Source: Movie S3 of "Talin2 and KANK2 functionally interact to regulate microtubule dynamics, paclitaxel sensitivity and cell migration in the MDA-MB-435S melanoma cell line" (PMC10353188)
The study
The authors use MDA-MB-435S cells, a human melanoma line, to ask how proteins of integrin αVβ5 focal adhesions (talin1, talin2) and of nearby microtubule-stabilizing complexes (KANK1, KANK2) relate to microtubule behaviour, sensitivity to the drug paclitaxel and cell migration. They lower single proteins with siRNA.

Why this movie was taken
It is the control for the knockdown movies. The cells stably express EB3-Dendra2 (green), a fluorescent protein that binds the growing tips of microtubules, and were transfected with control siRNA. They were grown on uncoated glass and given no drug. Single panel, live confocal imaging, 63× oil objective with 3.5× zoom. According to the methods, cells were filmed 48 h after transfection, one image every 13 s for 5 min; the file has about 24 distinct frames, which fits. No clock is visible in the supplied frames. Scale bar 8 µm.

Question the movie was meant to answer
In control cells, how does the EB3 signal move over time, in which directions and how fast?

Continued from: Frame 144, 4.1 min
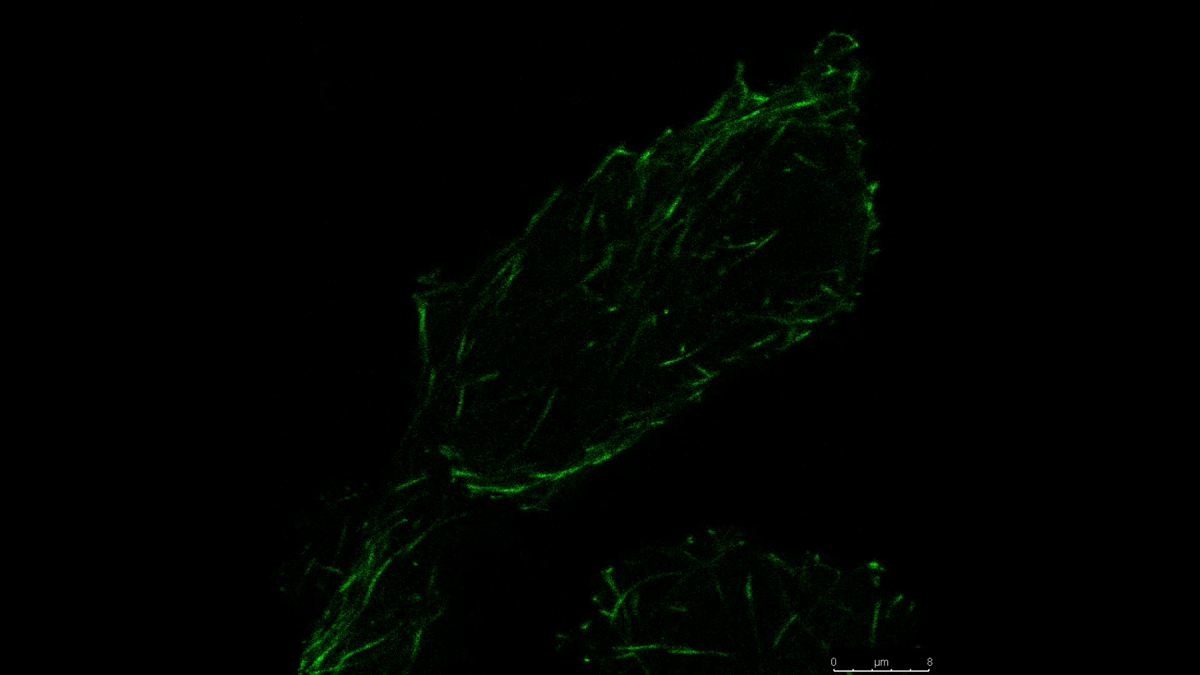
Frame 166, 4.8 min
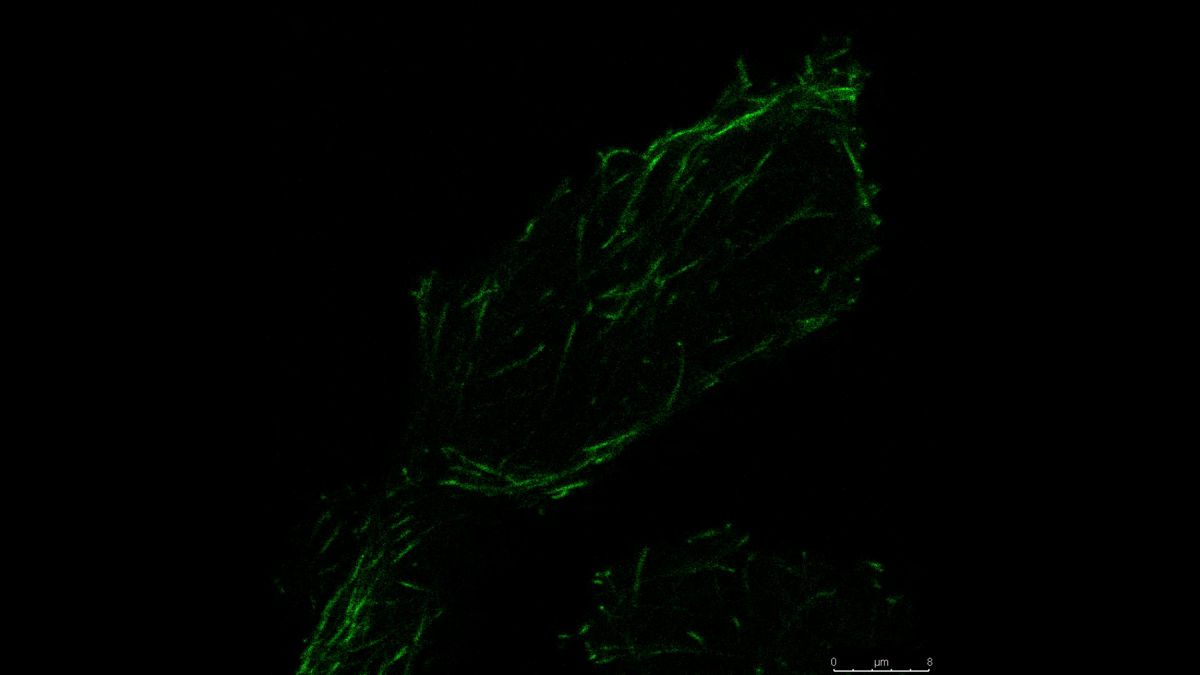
The control microtubules end the movie much as they began, growing in several directions while other ends lose EB3. The one entering the dark area by the probable nucleus gains about 1.4 µm in each of the first two 13 s steps, then about 2 µm, and curves toward the broad end as it dims. Near the lower margin, a streak lengthens to about 6 µm from beside an EB3 spot as its tip grows to the margin and bends along it. By the last step the spot is separated from the streak by a dimmer stretch, so it may be a static structure from which the microtubule grew, not slow EB3 release.

From the upper margin, another plus end grows inward at roughly 9–12 µm/min, while one near the narrow end heads toward mid-cell at nearer 7. In the lower neighbour, the leading end of the tandem pair slows to about 1 µm per step or less close to the margin, where another end stops beside it. EB3 stays bright at these fronts for about 26 s while the stretch behind fades, then dims too; that whole cell loses some signal, so focus may contribute. At the broad-end tip, EB3 fades from a curved microtubule, and short streaks now lie there. Turnover therefore persists throughout, but whether adhesions influence it remains untested here.

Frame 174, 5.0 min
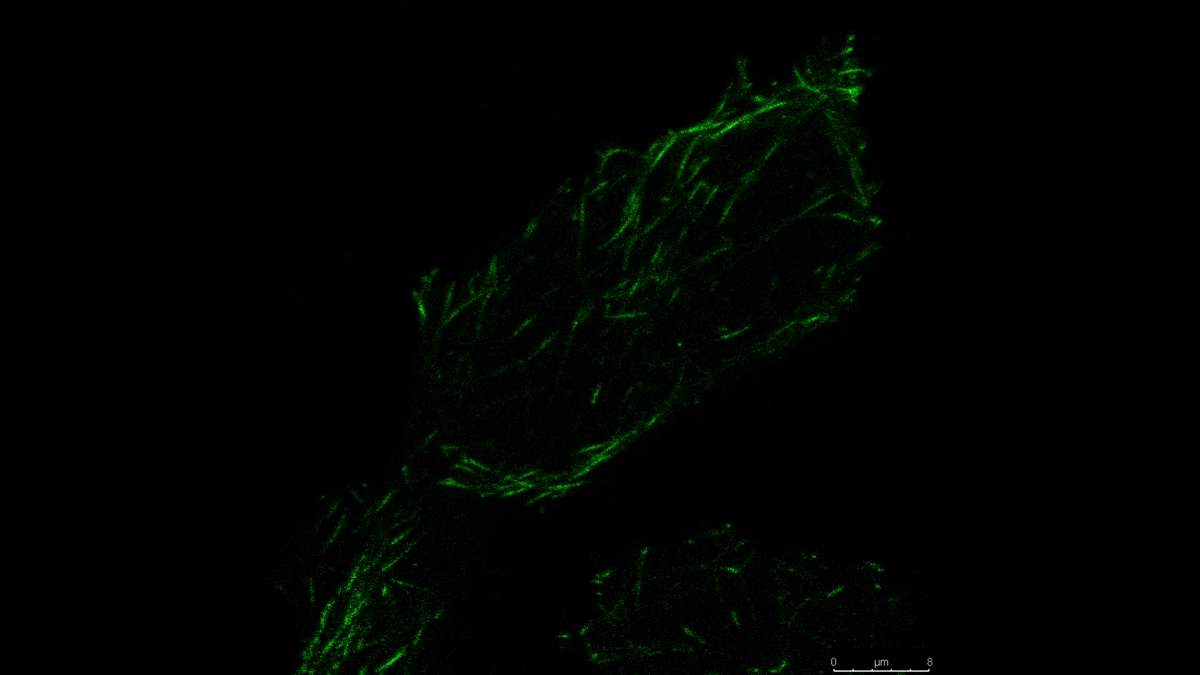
The control microtubules are still growing in several directions in the last step, so no end state is reached. The plus end that crossed the dark area by the probable nucleus gains about 2.4 µm (roughly 11 µm/min) and brightens near the broad-end margin, so its earlier dimming was probably a change of focus. Its neighbour diverges toward the same margin at about 9–10 µm/min. In mid-cell, others extend toward the broad end at 8–12 µm/min, while one from the upper margin grows toward the narrow end at about 10.

EB3 fades along the curved microtubule near the lower margin, as expected once its lattice matures, yet the spot where it began stays bright. A young lattice would have lost EB3 first at its oldest part, so the spot is more likely a separate static structure than a mark of slow release.

In these control cells, EB3 thus moves both ways along the cell, typically at about 8 µm/min (most steps 6–10), sometimes slowing at the edge. Only the knockdowns can test the adhesion proteins' role.

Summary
Microtubules in this control cell continually renew themselves at their plus ends. EB3 binds the young lattice behind a growing tip and leaves as that lattice matures, so streaks report growth and usually fade after it stops. At 0.0 min many ends are labelled throughout the cell. From 0.4 min individual ends can be followed, growing toward both the broad and narrow ends. Between 0.9 and 1.7 min several slow at the margin, and by 2.2 min EB3 has largely left the one arching over the probable nucleus, although focus loss could contribute. From 1.3 to 2.8 min one end runs about 13 µm from mid-cell toward the narrow end, dimming while it still grows, so fading alone does not prove arrest. At 3.0–3.5 min some ends grow inward from the edge, and others stall at the cortex. From 4.1 to 5.0 min ends cross the dark area beside the probable nucleus while others lose EB3. The cell outline barely changes, and growth and turnover persist. The main cell's signal falls by about 40%, as it also does in the untransfected control (Movie S1), most likely by bleaching. Shrinkage itself is invisible to this marker.

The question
Answered for selected ends. EB3 streaks advance tip-first along straight or gently curved paths, in both directions along the cell, with some running inward from the margin or bending along it. No single radial centre is evident in this plane, unlike the cell in Movie S1. Across 69 steps from 18 traceable ends, the median is about 8 µm/min, with the middle half between 6.5 and 9 and most between 5 and 11. Near the edge the picture is mixed: some ends drop to a few µm/min or less in the last micrometre or two, others arrive at nearly full speed. In HeLa cells expressing wild-type KANK1, growth is almost 2.5 times slower at the margin than in the centre (PMC4995097); slowing here is less uniform. Tracks were chosen for visibility, so crowding, 13 s sampling and one focal plane prevent a population average or outward-to-inward ratio, and may hide the fastest ends. One control movie cannot show an adhesion protein's effect.

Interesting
EB3 streaks are long. A new one typically lengthens for about 26 s with its rear in place, then travels with its tip at 3–5 µm, sometimes trailing faint EB3 for up to about 9 µm. EB3 therefore stays some 20–30 s on each stretch of lattice. I am confident of the length, which looks similar in the untransfected cell of Movie S1, but not of the cause: slow lattice maturation, lattice binding or high expression. The longest bright stretch, nearly 10 µm at 4.1 min, is two microtubules in tandem. Comparing endogenous EB1 and total tubulin in cells with different EB3-Dendra2 levels would test it.

EB3 recurs at the same edge sites, notably the broad-end margin and the narrow-end corner, from 0.0 to 5.0 min while individual streaks come and go. These sites may capture tips, but pointed edges could simply funnel them, and at the lower-margin spot ends later grew past. I am moderately sure of the recurrence and unsure of the mechanism. Co-imaging talin or KANK with EB3, then knocking each down, would distinguish these.

One end on the lower margin at 3.5 min stalled yet stayed bright before fading by 4.1 min. EB3 loss may lag behind arrest, as the 20–30 s stay would predict, or a second tip arriving beside it may have kept it bright. I am not very sure, with a single clear case. Imaging EB3 and tubulin together every 1–2 s in thin volumes would resolve it.

